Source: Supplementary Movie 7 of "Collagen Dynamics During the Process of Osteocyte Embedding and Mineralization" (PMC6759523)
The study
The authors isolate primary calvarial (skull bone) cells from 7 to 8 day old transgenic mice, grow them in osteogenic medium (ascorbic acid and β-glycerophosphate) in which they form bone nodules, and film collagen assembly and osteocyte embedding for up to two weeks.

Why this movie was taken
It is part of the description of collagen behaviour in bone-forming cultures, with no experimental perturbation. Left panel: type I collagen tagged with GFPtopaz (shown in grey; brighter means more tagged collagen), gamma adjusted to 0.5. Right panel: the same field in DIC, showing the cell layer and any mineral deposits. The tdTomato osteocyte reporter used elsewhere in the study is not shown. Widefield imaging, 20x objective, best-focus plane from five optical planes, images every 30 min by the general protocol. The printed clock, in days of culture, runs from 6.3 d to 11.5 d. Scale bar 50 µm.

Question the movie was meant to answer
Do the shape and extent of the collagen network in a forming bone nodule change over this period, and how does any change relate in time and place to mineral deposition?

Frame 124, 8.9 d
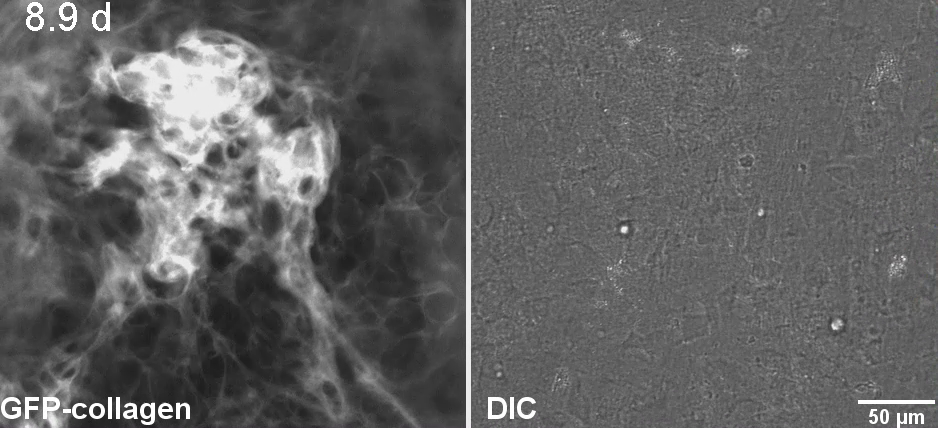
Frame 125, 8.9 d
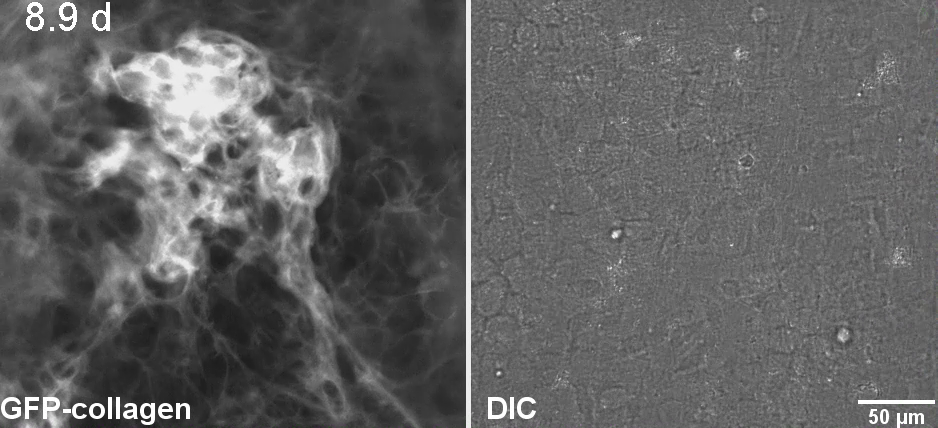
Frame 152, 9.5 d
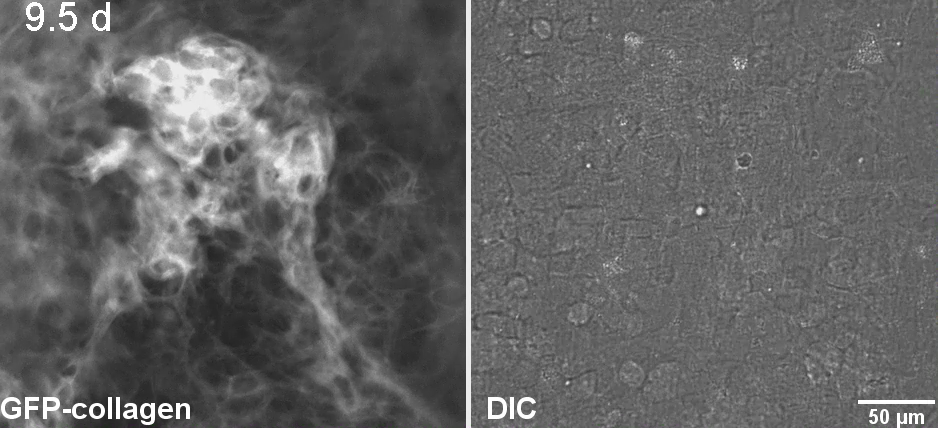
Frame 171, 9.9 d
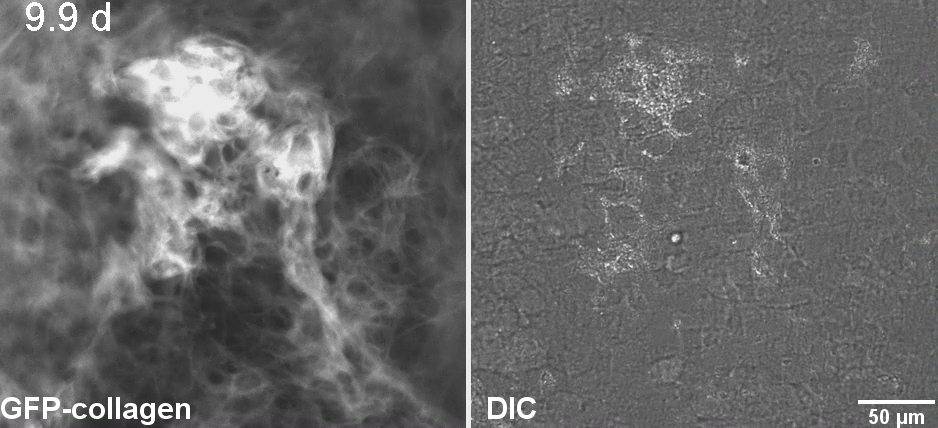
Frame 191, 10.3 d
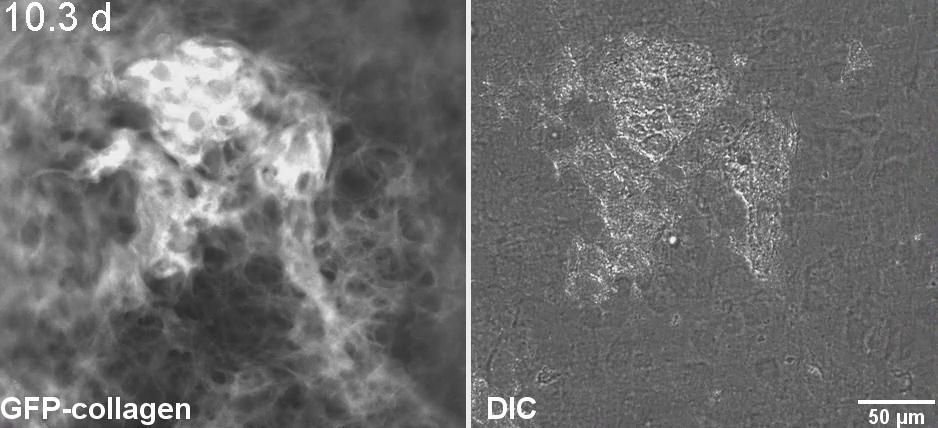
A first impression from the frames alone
Taut, aligned collagen cables give way to a rounded mesh as contraction ends. Seen: long straight cables and radial strands are prominent through about 9.1 d. From 9.3 to 9.9 d the cable from the lower flank and many hollow strands lose definition, the outer cable broadens, and loops about one cell wide appear around it, including polygonal meshes in the hollow later. This overlaps the end of contraction and the start of mineral. Inference: osteoblasts may switch from pulling fibres to depositing collagen around their own borders, or tension may be lost first. New haze could also hide old cables.

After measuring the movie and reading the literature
Fine collagen strands fade while cell-sized mesh appears
In one forming bone nodule around day 9, fine collagen strands in a gap are replaced faster than before while collagen loops about one cell wide build up beside it, but the thick right-hand cable survives and thickens, and no loss of tension was measured.

The first reader proposed that taut collagen cables give way to a rounded mesh as nodule contraction ends, perhaps because osteoblasts stop pulling or tension is lost. The tests that would decide the cause (recoil, a z-stack, old-versus-new collagen labelling) cannot be run on this movie, and the complete change is seen in one of three independent fields.

What is seen is narrower. In the hollow, thin strands turn over faster after about frame 118. With a displacement search, 14-16 of 20 tiles are still recognisable after 40 frames for starts 34-90, against 9, 8 and 9 of 20 for starts 118, 132 and 146; nodule core tiles stay at 11-12 of 12 in these windows. Beside the right cable, one-cell-wide loops appear from about frame 140, and linear intensity there triples, 54 to 170, by frame 223.

Several measurements go against a switch. Early windows are nearly as unstable: 11-12 of 20 tiles at starts 8-20, and more tiles lost half their contrast at starts 6 and 46 (9 and 8 of 20) than at 116-126 (5-6 of 20). The hub of the radial strands thins steadily from frame 34, and some diagonal strands remain at 142-158. The outer area lost its alignment by frames 90-110. The right cable keeps its direction within 55-61 degrees and brightens; 7 of 8 of its tiles match across frames 118-158. My earlier flow-tracked step, from 0.92-1.32 to 0.58-0.60, overstates the abruptness.

Contraction was nearly complete by frame 121 (79% of area, 75% at the end). That is a coincidence in time, not evidence of lost tension. A medium change also falls at about frame 124. The Movie 14 field steps at the same frames yet keeps straight edge fibres. Movie 4 gains surrounding loops without an isolated strand loss.

The best reading, inferred, is continuing cell-driven strand turnover plus late deposition around cells; a change of focal plane remains a serious rival. The source paper already describes fibril motion, compaction, and collagen assembled around cell-made holes. Fig. 3B shows the late mesh without comment, and Fig. 4B shows total collagen area near plateau after day 7. A stretched-to-relaxed matrix transition is known in fibroblast microtissues. What is left as new is small: a local, late mesh beside one compacted nodule.

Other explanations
1. Focal-plane change or tissue thickening (30%): only one best-focus plane of five is shown. For: steps at frames 124-125. Against: core matching stays near 0.92 across them, simple blur raises rather than lowers coherence, and change is spread over tens of frames. Not excluded; needs the z-stack.
2. Loss of tension as contraction ends (10%): contraction was nearly complete by frame 121, so order fits loosely. Against: right cable keeps its direction, strands thin long before, no recoil test possible in this movie.
3. New haze alone hiding unchanged strands (5%): smooth-haze simulation lowers hollow coherence only to 0.316, not 0.286; haze does contribute at the cables.
Mineral scattering in the hollow is unlikely: DIC texture stays 5-6 through frame 211.

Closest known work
Nearest: PMC6759523 (source; opened): same nodule, same push-then-assemble lacuna mechanism and fibril motion. Left as new: only the description that late mesh appears outside the compacted nodule while hollow strands turn over faster.
PMC10058249 (opened, passages): stretched-to-relaxed fibronectin during growth-to-maturation in fibroblast microtissues; says similar front-to-core changes were seen with pre-osteoblastic cells. Tension was probed there, not here.
PMC4539566 (opened, passages): collagen I co-localises with relaxed fibronectin in fibroblast cultures; no nodules.
PMC3458846 (opened, passages): ascorbic acid raises procollagen trafficking in osteoblasts; no mesh imaging.

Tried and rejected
Not runnable here: z-stack check, laser recoil, old/new collagen label, cell marker.
My first reading, that strand loss was abrupt and unique to frames 116-150, was narrowed: tile matching shows early windows about as low and the hub thinning from frame 34. Flow-tracked values exaggerate the step, since tracking can slip and they are normalised to brightening new features.
Right-cable straightness trace jumped between branches; not used. Medium change as sole cause rejected: no like hollow loss in flow-tracked ratios at frame 27 or 224, though early tile matches across frame 27 are low.
Other movies: Movie 4 survival shows no isolated drop, lower-right 0.67-0.69 already before its medium change, and its lower-right coherence rises 0.35 to 0.43 while right-rim falls 0.357 to 0.306. Movie 5 between-nodule survival dips near its medium changes and recovers, coherence there does not fall lastingly. DIC/GFP overlay undecided.

